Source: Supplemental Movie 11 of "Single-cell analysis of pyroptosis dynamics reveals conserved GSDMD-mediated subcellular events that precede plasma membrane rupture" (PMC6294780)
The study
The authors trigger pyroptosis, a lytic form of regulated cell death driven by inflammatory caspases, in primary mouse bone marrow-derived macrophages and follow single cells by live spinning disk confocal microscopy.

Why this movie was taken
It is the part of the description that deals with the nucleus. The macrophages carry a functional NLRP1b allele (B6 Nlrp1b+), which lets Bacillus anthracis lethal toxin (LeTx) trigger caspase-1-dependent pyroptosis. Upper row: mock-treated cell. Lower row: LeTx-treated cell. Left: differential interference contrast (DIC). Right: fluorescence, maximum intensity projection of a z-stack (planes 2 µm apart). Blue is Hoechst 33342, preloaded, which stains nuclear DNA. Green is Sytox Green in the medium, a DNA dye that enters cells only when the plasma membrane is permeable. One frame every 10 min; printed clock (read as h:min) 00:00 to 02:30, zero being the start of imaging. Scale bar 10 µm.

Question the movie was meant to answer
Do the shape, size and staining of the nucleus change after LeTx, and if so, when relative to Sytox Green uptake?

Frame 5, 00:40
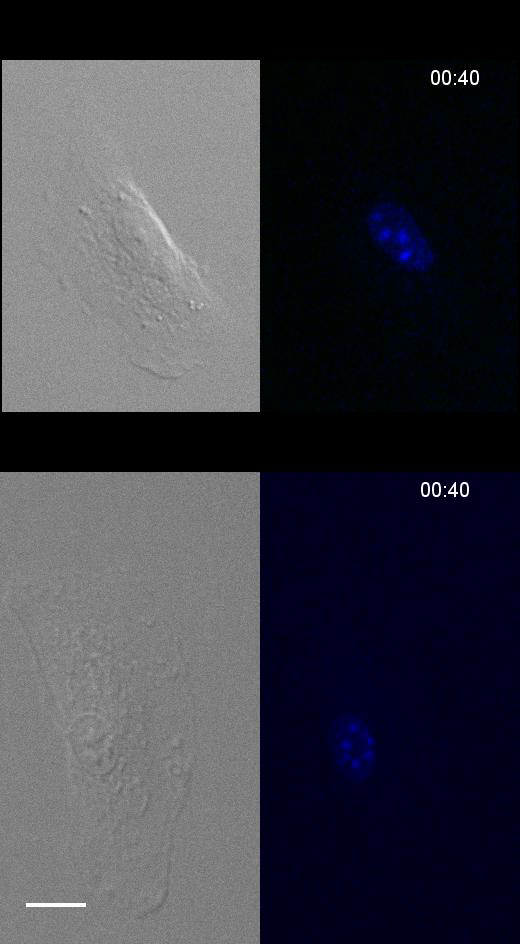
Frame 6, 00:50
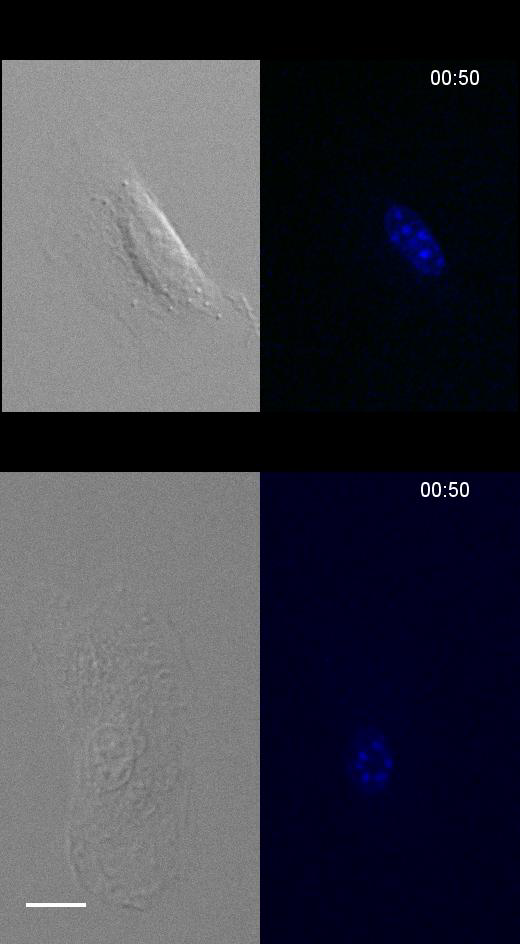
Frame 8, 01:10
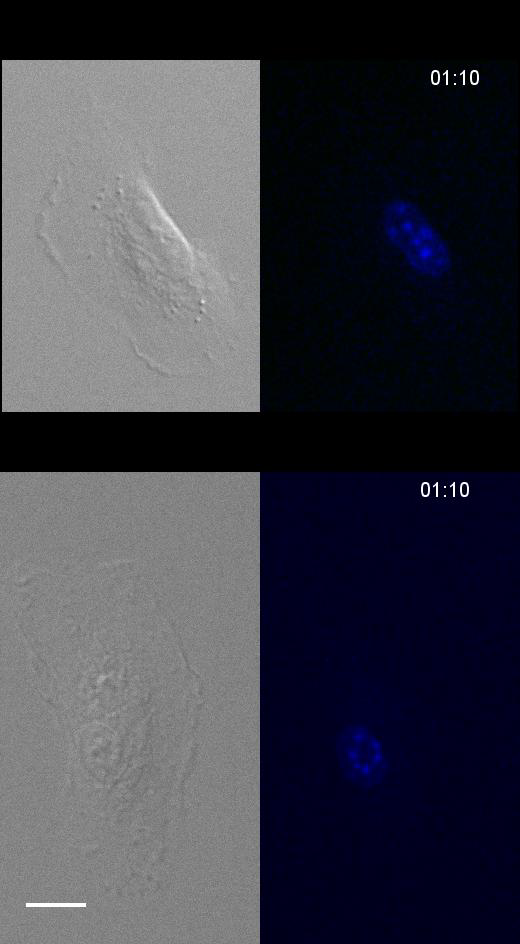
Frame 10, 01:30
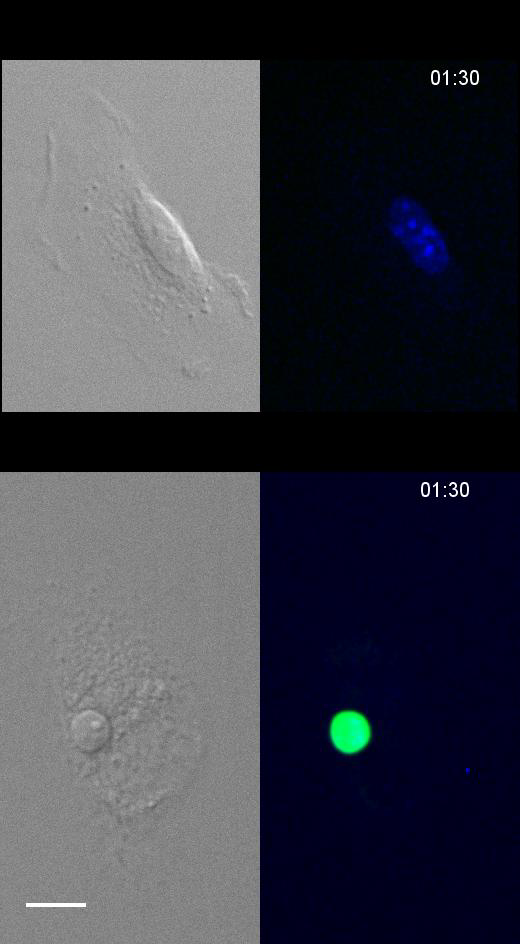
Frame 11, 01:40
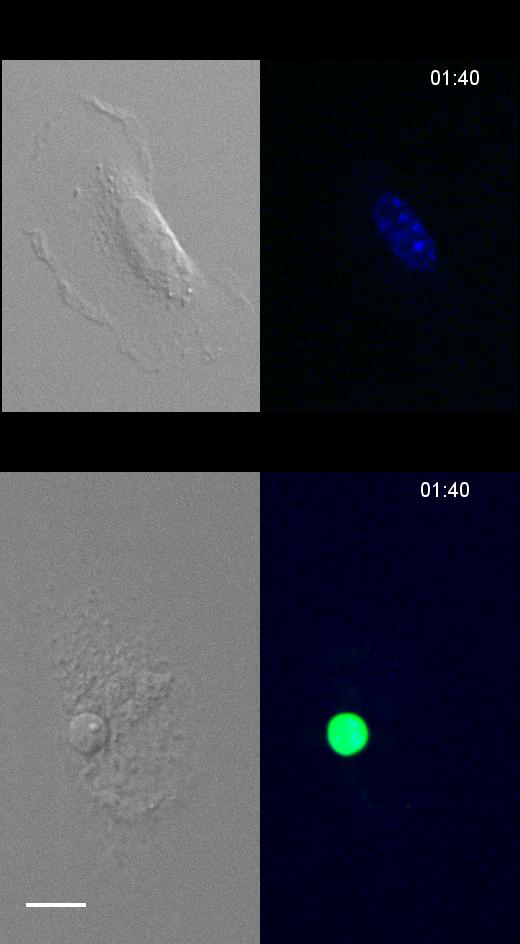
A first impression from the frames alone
Nuclear rounding, loss of thin margins and coarse granularity are nearly complete while Sytox has barely entered. Seen: at 01:10 the cell is spread, with folded margins and an oval nucleus. At 01:20 the nucleus is nearly circular with about a third less projected area, the thin sheets are gone and the cytoplasm is coarsely granular, yet Sytox is only a faint crescent. Established: gasdermin pores can pass ions before larger dyes accumulate. Inference: a mechanical collapse, perhaps of actin or nuclear anchoring, precedes bulk dye permeability and releases a flattened nucleus. The order of onset is hidden within 10 min.

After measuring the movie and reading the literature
Nucleus rounds as membrane dye starts entering
In a dying macrophage the nucleus becomes round, and most of its shrinkage is done, in the first frame where a membrane-leak dye is just detectable; the source paper already plots this coincidence, and only 1 of 5 movies suggests that the nuclear change comes first, by at most one 3-minute frame.

The proposed cause, mechanical collapse before dye entry, could not be tested: no movie I opened labels actin or the nuclear envelope. The order of events could be checked, and 1 of 5 cells favours the nucleus going first.

A macrophage spread on glass flattens its nucleus. In the toxin-treated cell the nucleus is oval for eight frames and then, at 01:20, round: the axis ratio goes from 0.66 to 0.94 and projected area falls 20-28%. The untreated nucleus does not do this. Sytox at 01:20 is real but weak (mean 2.7 grey levels after 0.3) and clips ten minutes later. Folded edges are no longer visible and the cytoplasm is coarser. The reader saw this correctly but overstated completeness: 30-40% of the area loss comes later. Fig. 5a, apparently the same cell, shows dim dye over the whole nucleus at this time, so 'barely entered' depends partly on display.

In Movie 12, a different trigger, the Hoechst nucleus is rounder and smaller at the first weak Sytox frame at two of three thresholds. The others have no Hoechst, so I rely on the nuclear rim in DIC. In Movie 13 the rim sharpens in the same frame, 163, in which green first exceeds its local background. In Movie 2 rim and dye appear together and the nucleus stays oval. In Movie 6 the rim appears, and mitochondria collapse, one frame before dye is measurable. DIC clarity is not shape, and compressed video hides weak dye; some clocks disagree with captions.

The simplest reading is one late transition: the membrane opens to small molecules, the nucleus changes shape within minutes, and Sytox then accumulates slowly. Loss of thin margins does not generalise: Movie 2 keeps its outline and Movie 13 expands.

The source paper already makes the main point. It states that nuclei stay ellipsoid until Sytox positivity and then round and condense, plots it, and gives single-cell curves in which most nuclei are round at the first positive frame although Sytox ranges from about 20% to 100%. Loss of movement and of mitochondrial potential at pore opening, with size-dependent dye entry, is published too, as is actin remodelling minutes before rupture. What remains open is the order in the last minutes and whether released tension rounds the nucleus. These movies decide neither, so I score the finding low.

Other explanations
1. Mechanical collapse (actin or nuclear anchoring) before bulk dye entry, releasing a flattened nucleus: about 10%, and untested. For: rounding with falling projected area fits an un-flattened nucleus; Movie 6 permits a lead (1 of 5 cells). Against: Movies 13 and 2, with finer sampling, show the changes together; margin loss does not generalise (Movie 2 keeps its outline; Movie 13 expands). Fig. 1c,d shows compact nuclei with ROCK or myosin-II inhibitors, by eye only.
2. Osmotic or ionic chromatin compaction after permeabilisation: about 10% as the main cause, and may contribute to later shrinkage. Hoechst mean rises 83 to 150, but late blue may contain Sytox bleed-through.
3. Display clipping as the whole cause of 'barely entered': under 5%. Clipping exaggerates it, but weak-then-strong Sytox is measured in 4 of 4 other movies.
4. Focus drift: unlikely for Hoechst (z-projection, mock steady); possible for the DIC margins, granularity and rim.

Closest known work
Nearest: PMC6294780 (source, opened): same cells and result. What is left: sub-10-min order and mechanism, neither settled here.
- PMC5682879 (opened): BMMs given RodTox stop moving, lose mitochondrial potential and begin swelling with GSDMD-dependent permeability; dyes enter at size-dependent rates; lysis later. No nuclear rounding in passages returned.
- PMC11695261 (opened): GSDMD- and calcium-dependent F-actin filopodia minutes before rupture; calcium peaks 1-2 min before rupture. Actin assembly, not collapse, and not nuclear shape.
- PMC13345548 (preprint, opened): calcium-calpain-ALIX link after GSDMD pores; no nuclear rounding in returned passages.
- PMC8293990 (abstract only): cytoskeleton depolymerisation with swelling in pyroptotic astrocytes.
- PMC5974301, PMC10576810 (abstracts only): loss of the perinuclear actin cap goes with taller or spherical nuclei in living cells.
A remembered calpain-vimentin pyroptosis paper was not returned by a check and is not used.

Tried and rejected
- My first reading that Movie 13 shows a dye lag: dropped, because green minus local background already rises at the frame where the nucleus sharpens.
- Automatic DIC footprint for margin loss: failed on the low-contrast cell (11,000-25,000 px, unrelated to the visible outline).
- Sytox as a percentage of maximum: rejected, later frames clip and background is zeroed.
- 'A third less area': 20-28% in that step, and the 50% threshold is unstable.
- Margin collapse as a general step: not seen in Movies 2, 6 or 13.
- Absolute timing: Movie 12 lower clock steps 3 min against 10 in the caption; Movie 13 clock about 0.5 min against 1.5; Movie 2 clock 1 min against 3. Intervals are nominal.

